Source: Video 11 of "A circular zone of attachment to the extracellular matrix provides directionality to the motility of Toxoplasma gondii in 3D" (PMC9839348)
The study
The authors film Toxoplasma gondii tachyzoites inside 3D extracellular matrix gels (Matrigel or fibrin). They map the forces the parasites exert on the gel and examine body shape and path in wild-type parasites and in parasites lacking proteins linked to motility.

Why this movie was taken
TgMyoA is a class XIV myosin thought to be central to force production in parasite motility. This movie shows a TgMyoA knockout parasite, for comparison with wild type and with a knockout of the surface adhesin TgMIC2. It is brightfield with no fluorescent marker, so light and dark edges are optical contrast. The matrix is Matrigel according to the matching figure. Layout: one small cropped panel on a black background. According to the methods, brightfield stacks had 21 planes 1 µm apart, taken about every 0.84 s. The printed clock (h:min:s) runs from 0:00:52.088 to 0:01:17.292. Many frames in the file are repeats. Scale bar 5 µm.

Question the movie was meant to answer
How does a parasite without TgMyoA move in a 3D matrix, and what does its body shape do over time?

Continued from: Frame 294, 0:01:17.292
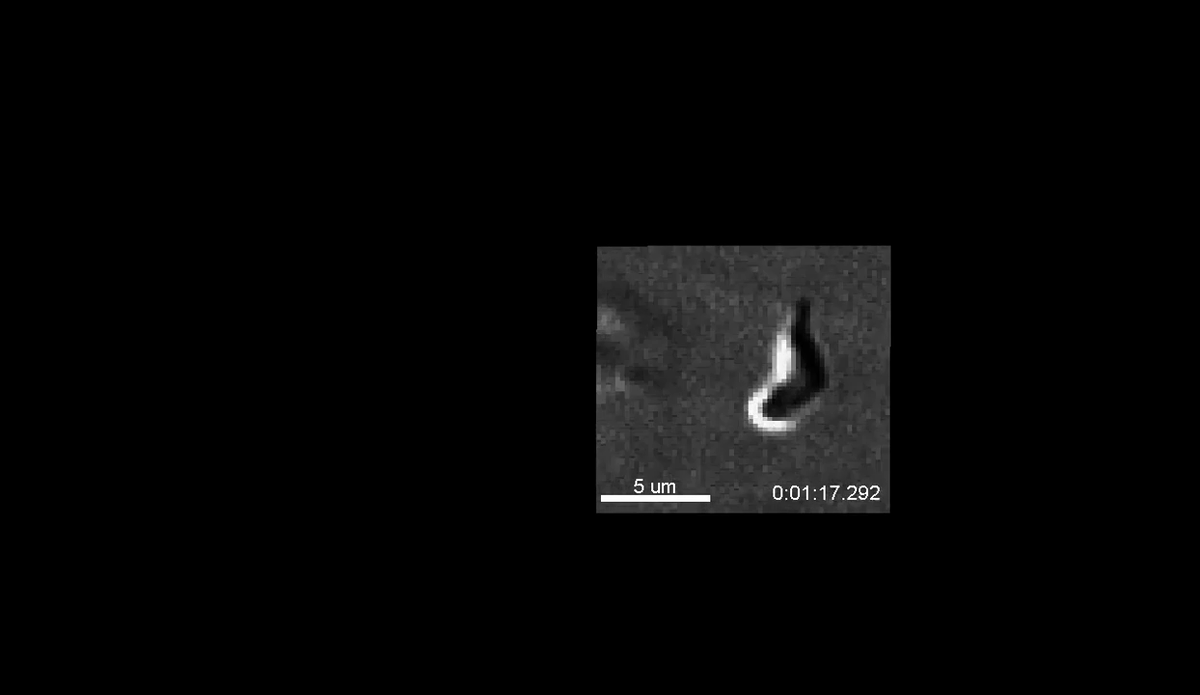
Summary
A *Toxoplasma* tachyzoite moves by pulling on matrix through surface adhesins coupled to actin and, in wild type, MyoA. This parasite lacks MyoA yet still travels through the gel under its own power, since nearby gel features stay put. At 0:52 it is a gentle crescent about 7 µm long. It creeps at about 0.1–0.2 µm/s until about 1:03, with its leading end, probably apical, turning toward the concave side. From 1:04 to 1:06 it speeds up and passes through a nearly right-angled bend; the rear reaches about 0.7 µm/s and gains on the tip, which moves at about 0.4 µm/s. It slows by 1:09, almost stalls from about 1:11, then creeps again to 1:17 as the tip turns slightly outward. Each end is displaced about 4.5 µm in 25 s, or 0.18 µm/s net. Tip and rear come closer mainly because the body folds. Its length along the bend stays near 7 µm, but the outline loses roughly a sixth of its area between about 1:03 and 1:09, so tilt or roll probably contributes. MyoC moves along the pellicle when MyoA is removed (PMC4231161), which makes it a candidate motor, but how far it compensates is disputed (PMC10185354) and the movie cannot tell.

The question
Partly answered. Without MyoA, this parasite moves forward slowly, well below the wild-type mean of about 0.6 µm/s in Matrigel (PMC3906025). The centre of this cell moves about 0.14 µm/s, against about 0.4 and 0.6 µm/s in two wild-type clips and 0.8 µm/s in the MIC2-knockout clip from the same study. Its body changes from a crescent (0:52, 0:59) to a sharply bent form (1:06) and then a hooked, shallow S with a slim front and broader rear (1:12, 1:17). The bend drifts only about 1.5 µm after 0:59 while 3–4 µm of movement occurs at the ends. In the wild-type clips the body narrows to an obvious waist pinched from both sides, separating two lobes. Here a notch appears only inside the bend, with no matching indentation outside it, so a wild-type-like constriction is not shown; optical contrast is weakest at the bend, so a shallow one is not excluded. The MIC2-knockout cell swings and rolls with no evident two-lobed waist. No full corkscrew turn is visible here. One selected cell per condition, in a projected outline, cannot establish what is typical.

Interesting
First, the bend and its inner notch advance less than the body, most clearly around 1:05–1:09. Adhesin-bound matrix or a gel pore may set the turning point, although a changing body fold could look similar, and the notch later moves with the tip. Confidence is low to moderate. Fluorescent beads in the gel and a membrane marker, imaged in 3D, would show whether matrix is pulled inward there.

Second, the near-stall comes as the broader rear half reaches the bend. The nucleus, which limits passage through the tight junction during host cell entry (PMC6893294), may also resist a tight turn in gel, or traction may simply have faded. Wild-type parasites also slow where their path curves most (PMC3906025). Confidence is low. A nuclear marker would show whether stalls coincide with nuclear entry into bends across many cells.

Third, speed varies severalfold, and the rear sometimes gains on the tip. Wild-type parasites also move in bursts with pauses (PMC3906025), so the rhythm may be a general feature of gliding, with loss of MyoA mainly lowering the pace. Intermittent adhesin engagement is one possible cause, though tilt could mimic the mismatch between the ends. Confidence is high for uneven speed and low for cause. 3D tracking of both ends, with MyoC depletion or actin inhibition in this knockout, would test it.

